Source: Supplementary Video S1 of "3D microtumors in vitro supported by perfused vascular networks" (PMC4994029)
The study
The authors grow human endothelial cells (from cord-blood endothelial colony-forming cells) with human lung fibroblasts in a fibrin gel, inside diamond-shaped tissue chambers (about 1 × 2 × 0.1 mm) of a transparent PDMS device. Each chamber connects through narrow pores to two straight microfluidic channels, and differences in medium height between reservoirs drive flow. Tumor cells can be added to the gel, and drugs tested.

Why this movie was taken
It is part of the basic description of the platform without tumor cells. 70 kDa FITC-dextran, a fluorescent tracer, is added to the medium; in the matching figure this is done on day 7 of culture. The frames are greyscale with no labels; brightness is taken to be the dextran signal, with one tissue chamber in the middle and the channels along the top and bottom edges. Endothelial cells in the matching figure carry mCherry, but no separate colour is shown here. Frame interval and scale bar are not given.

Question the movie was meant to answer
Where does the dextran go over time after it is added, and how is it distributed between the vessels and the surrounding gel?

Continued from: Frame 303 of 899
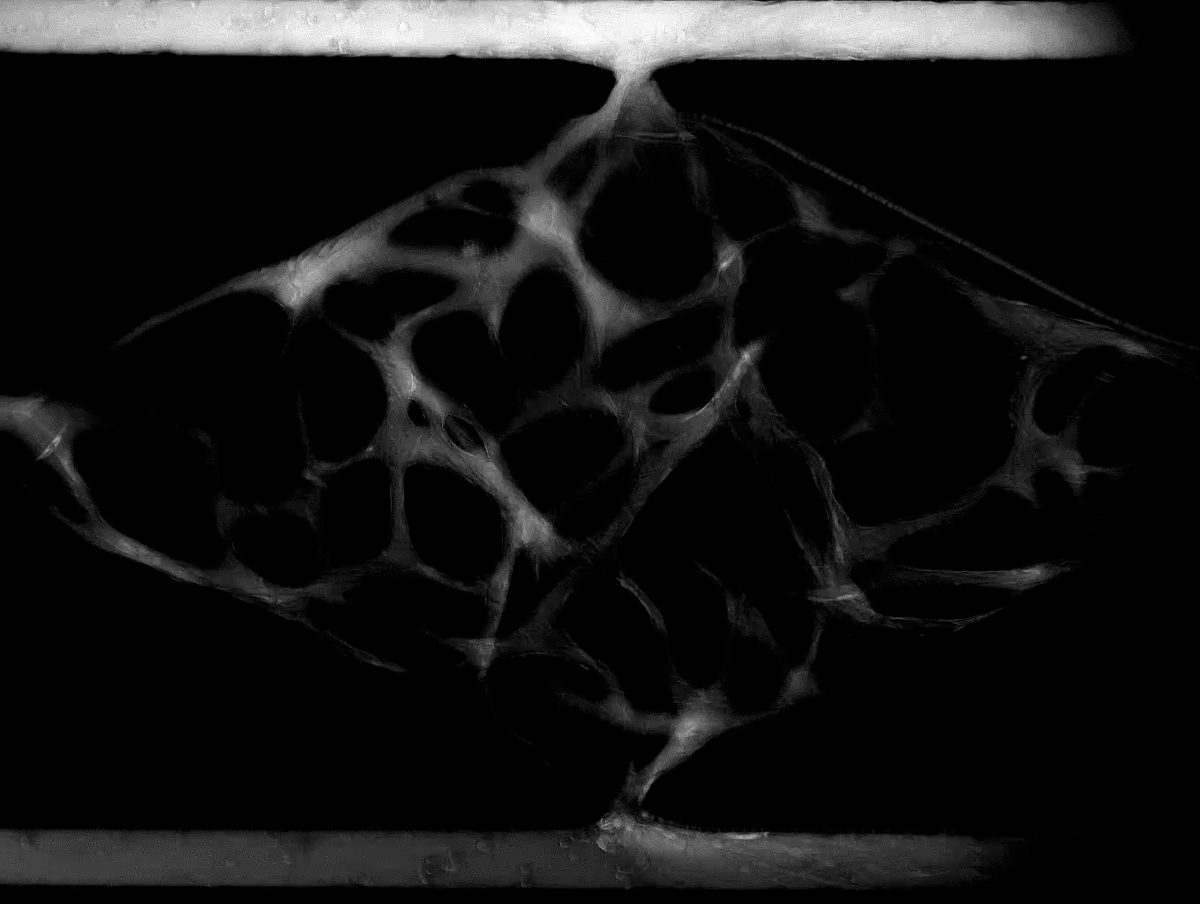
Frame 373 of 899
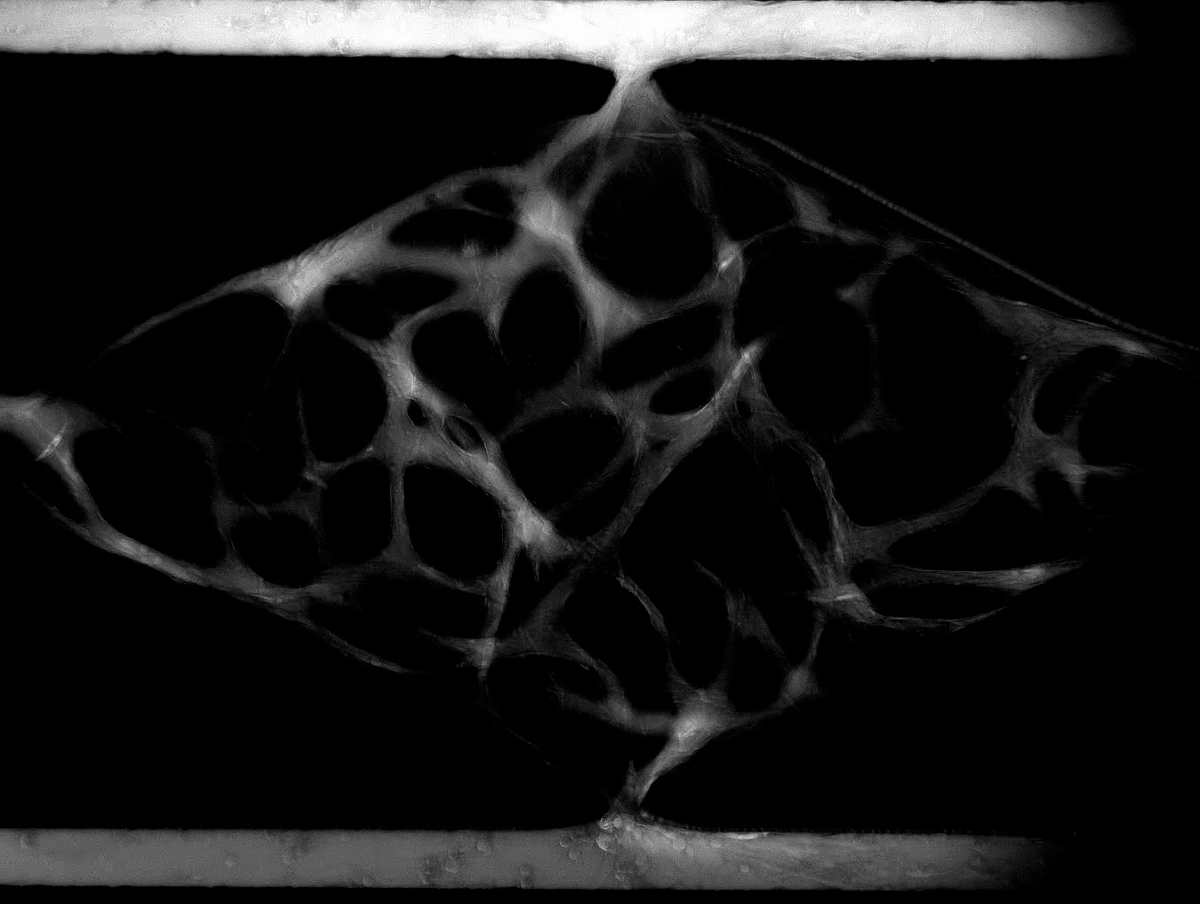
Vessels go on loading slowly while the outflow channel collects dextran much faster. No lumen visibly widens beyond the change expected from filling. The upper plexus gains about a tenth, and thin links toward the lower pore gain more in proportion, although the wall line stays nearly level, so this is probably tracer still replacing clear medium; part of the gain at the very end is shared by remote branches and may be flicker. The lower channel gains proportionally more, especially on the side of the pore that I read as upstream, where the signal now approaches that of the effluent side. The tapering band from this bed therefore stands out less. This doesn't mean the bed has stopped draining: the stream it joins probably already carries more tracer from other chambers or recirculating medium, so added effluent makes less contrast.

The larger gel islands stay dark beside long-filled vessels, which still argues against gross leakage. A haze just inside the upper pore is building: before the late rise it has nearly doubled in the top of the large loop and grown by about two fifths in the gel pocket beside it, with the wall line about level. Signal close to the dark cutoff exaggerates such ratios, but the steady climb favours a little dextran entering gel there.

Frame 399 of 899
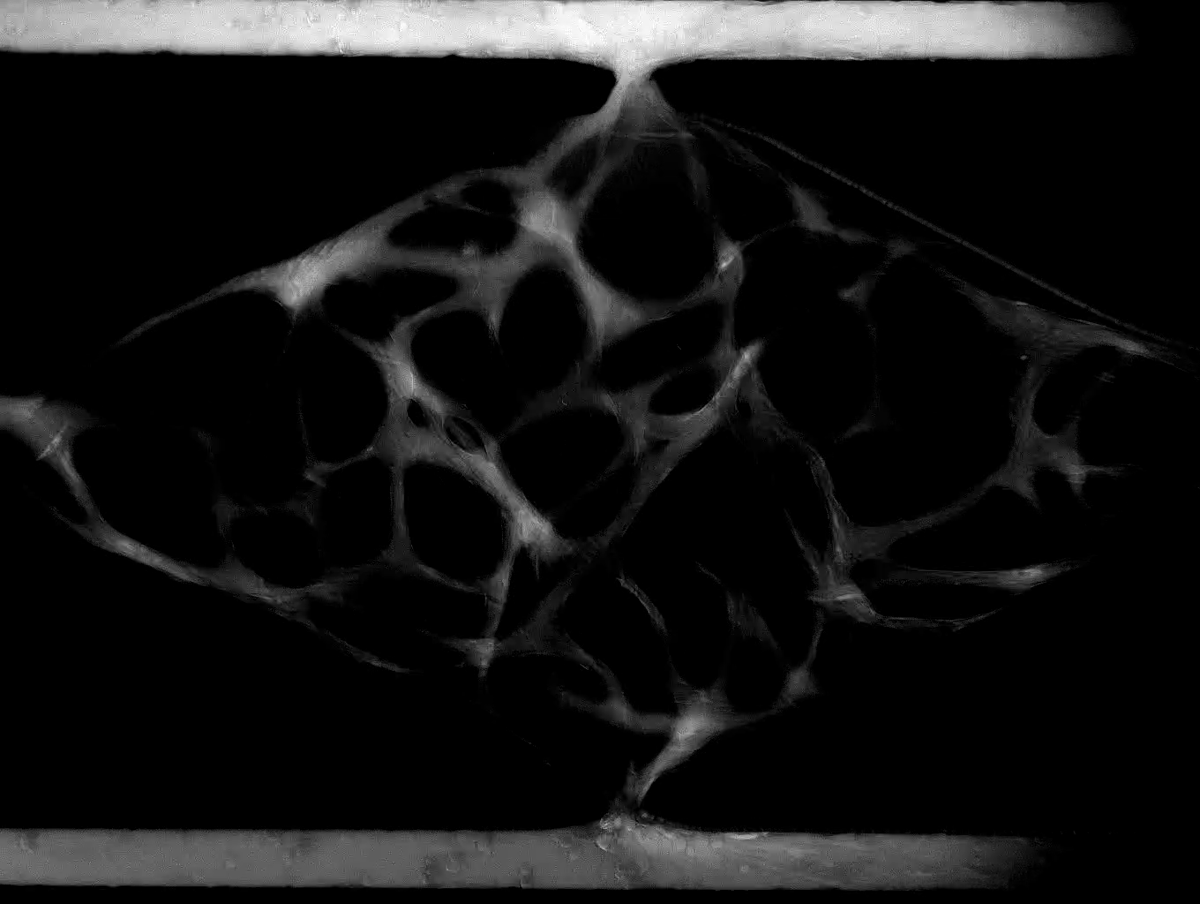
The perfused bed shows no lasting change: dextran occupies the same connected lumens, no branch opens and no vessel changes calibre. The vessels brighten and fade three times and end dimmer, but the inlet channel, remote branches and device-wall line swing with them. Fluctuating illumination or gain explains this better than pulsing flow or tracer washing out. The outflow channel still gains on both sides of the pore: between the swings, when the wall line is back at its starting brightness, the channel is about a tenth brighter than before while the vessels are nearly level. Tracer is therefore still accumulating downstream even though the last frame is dim.

The brighter moments are useful for the barrier question. The faint haze inside the large loop below the upper pore strengthens, then weakens as the vessels dim, while most other gel islands stay dark. It may be dextran entering the gel at the pore or crossing nearby endothelium, or out-of-focus light from bright vessels. Because the haze follows the overall brightness through these swings, this interval adds little evidence of its own for progressive entry.

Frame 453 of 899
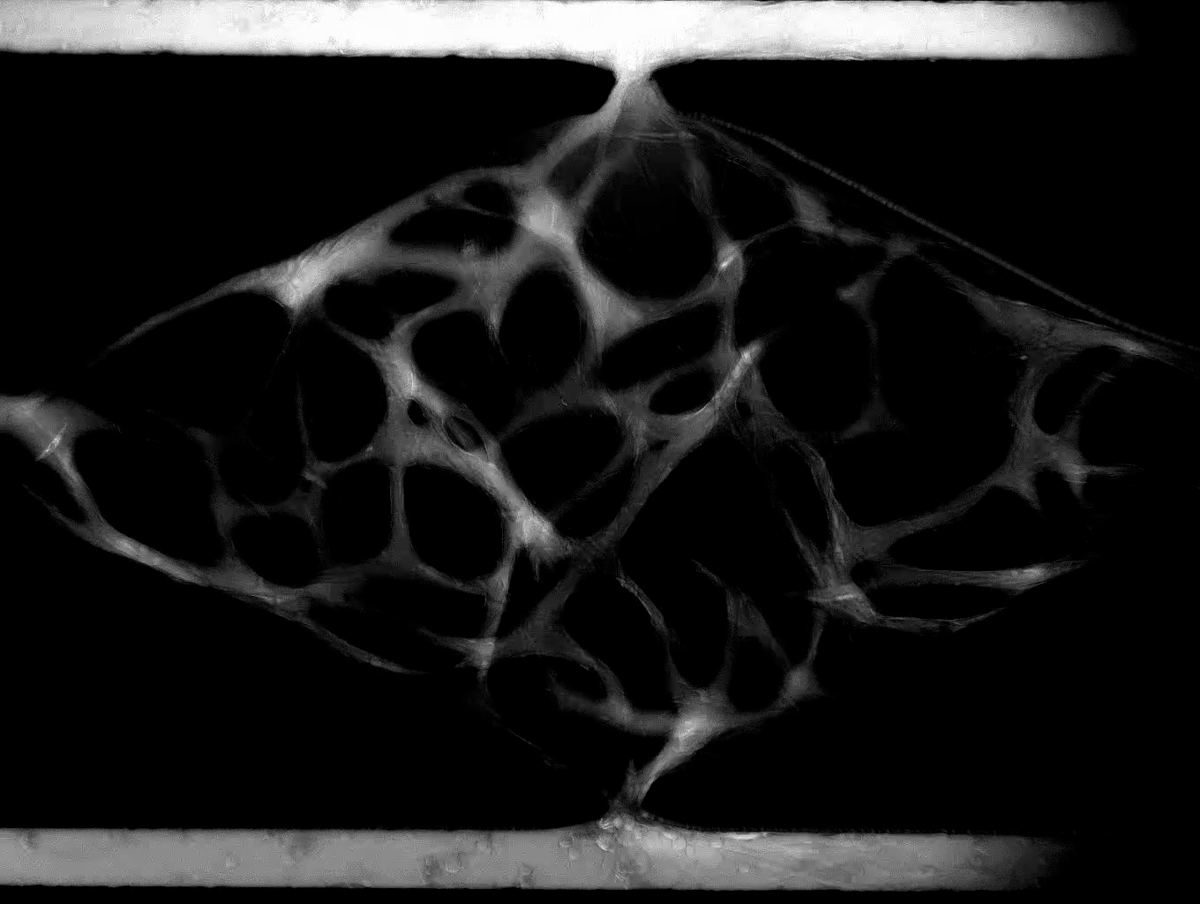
The perfused bed keeps its pattern: dextran fills the same connected lumens, no major branch opens and no vessel changes calibre. The inlet channel, plexus, remote branches and faint strands brighten together, mostly early, recovering from the dim moment at frame 399. That simultaneity points to illumination or gain rather than a new tracer pulse, and the faint strands are probably rising back above the dark cutoff. The outflow channel gains about twice as much in proportion as the vessels and the device-wall line do, so it is still collecting dextran beyond the shared recovery.

The haze below the upper pore is clearer and forms a fan, strongest at the pore and fading into the large loop. It is also real growth: compared with frame 373, when the device-wall line was equally bright, the haze in the top of the loop has about doubled while the bordering vessels gained about a tenth. This gradient and growth favour dextran entering gel directly from the channel, perhaps where endothelium incompletely seals the pore, over leakage through the loop's vessel walls; out-of-focus light could contribute. Most other gel islands stay dark beside filled vessels, so gross leakage across the endothelium remains undetected.

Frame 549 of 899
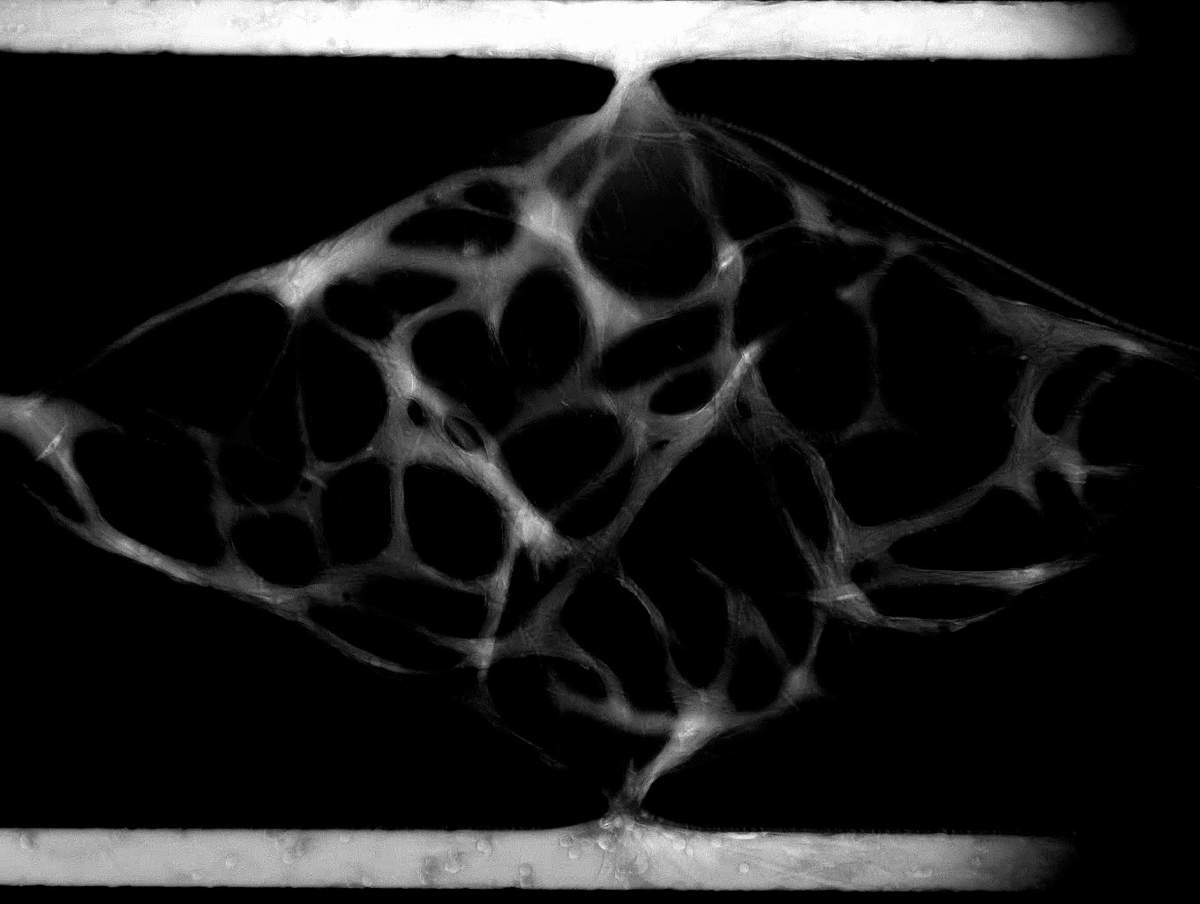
The bed is close to steady perfusion, while the outflow side continues to load with dextran. The lower channel brightens gradually on both sides of the pore, yet the device-wall line is unchanged and the plexus gains only a few percent, so a gain shift doesn't explain it. Vessels nearer the lower pore gain about a tenth, as slow paths finish replacing clear medium. The channel now outshines most vessels, probably because it is a deeper column of labelled medium, not because its concentration is higher. The two sides are close to equal, leaving little contrast for this bed's own effluent and again suggesting tracer from other chambers or recirculation.

The haze below the upper pore grows by roughly two fifths at the top of the large loop and reaches further into it, while the neighbouring vessels stay about as bright. This strengthens the case that dextran is slowly entering the gel, by diffusion or seepage, probably from the channel at an incompletely sealed pore, though leakage from the feeder vessel remains possible. Most other gel islands stay dark beside long-filled lumens, so any leak looks local rather than network-wide, within the limit of the dark cutoff.

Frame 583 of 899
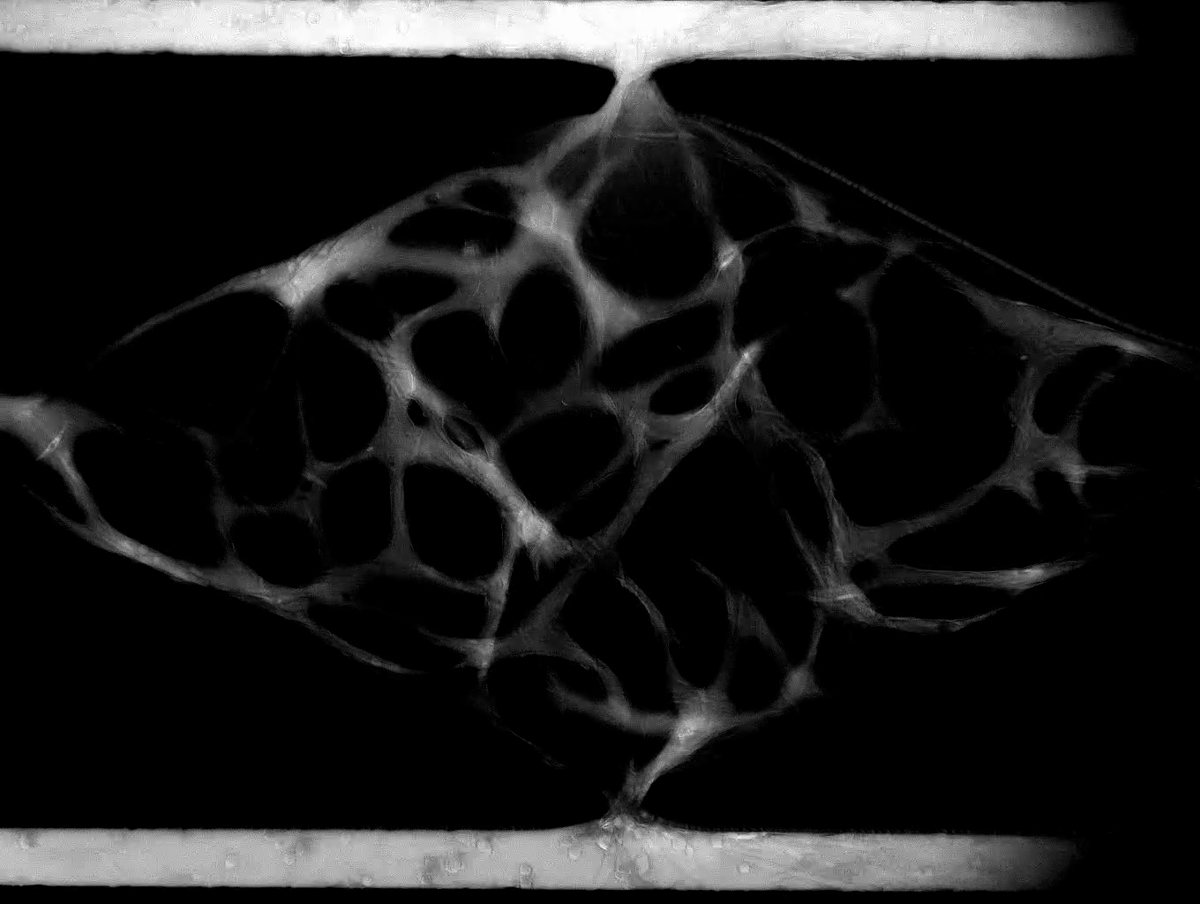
The bed remains close to steady perfusion: dextran occupies the same connected lumens, no branch opens and no vessel changes calibre. After a brief bright moment the plexus, remote branches and device-wall line dim together, with a partial recovery on the way, so fluctuating illumination or gain explains this better than washout or a fall in flow. The outflow channel ends as bright as it began despite that dimming, which is compatible with continued collection of tracer but is too small a difference to measure it.

The fan-shaped haze below the upper pore fades with the rest and loses proportionally more than the bright vessels beside it, as weak signal near the dark cutoff should. This interval therefore says nothing for or against dextran being held in the gel, and no advance into the large loop is visible. Most other gel islands stay dark, so gross leakage across the endothelium remains undetected, although this dimmer view would hide weak signal.

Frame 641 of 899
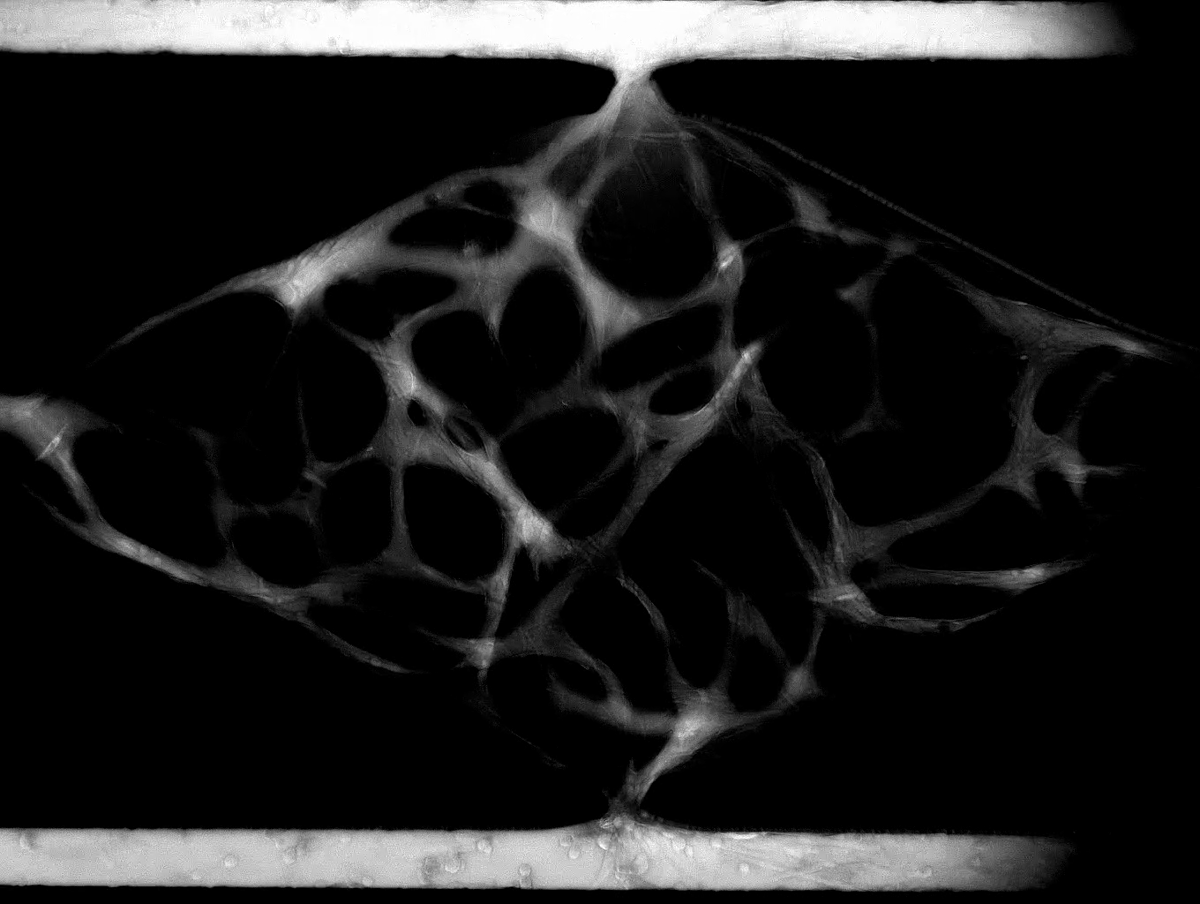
The bed stays close to steady perfusion while labelled medium keeps building up in the outflow channel. The lower channel brightens by about a tenth on both sides of the pore, although the device-wall line ends level and the plexus gains only slightly, so a rise in gain cannot explain it. It now comes closer to the inlet channel, whose signal looks near saturation, so how close the two concentrations are can't be judged. Even if they converge, flow needn't stop: it depends on the pressure difference between channels, not on a tracer gradient. The loss of contrast simply makes dextran a poorer reporter of this bed's own drainage.

No branch opens and no vessel changes calibre. The fan-shaped haze below the upper pore gains more than the vessels around it, nearest the pore above all, and barely changes deeper in the large loop. Entry of dextran into the gel there therefore seems slow but continuing. Most other gel islands remain dark, so the endothelium still shows no gross leak, within the limit of the dark cutoff.

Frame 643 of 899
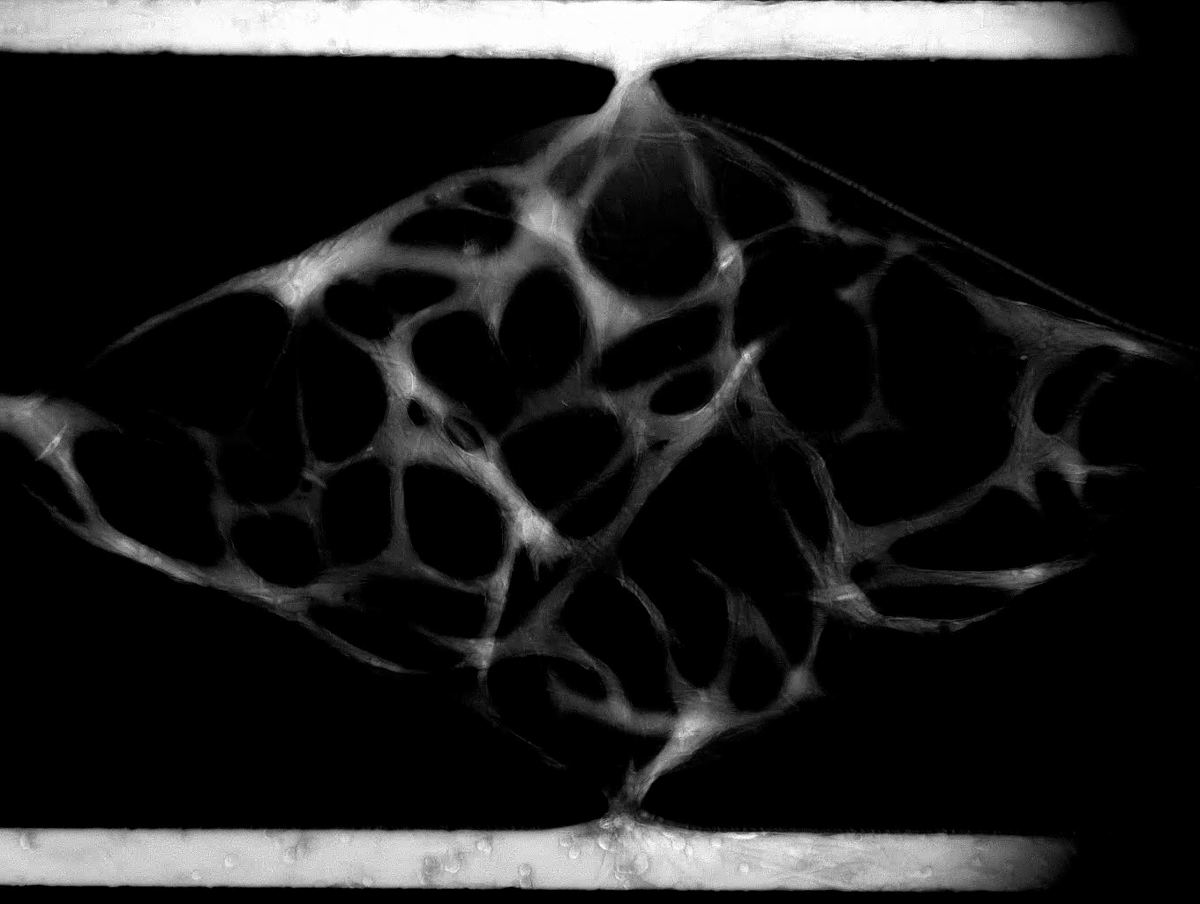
The perfused bed did not change its pattern over these two frames: dextran fills the same connected lumens and no branch opens. With most lumens already loaded, so short an interval should bring little net change in tracer.

The vessels, the outflow channel, the non-perfused device-wall line and the haze below the upper pore all brighten a little in this one step, so illumination or gain has shifted. The haze gains most in proportion because faint signal near the dark cutoff responds most to such shifts. Dextran advancing through fibrin by that much in two frames is unlikely given how slowly the haze has grown so far, so this does not count as new leakage. The other gel islands stay dark with sharp borders, leaving the earlier reading of a largely retentive endothelium unchanged.

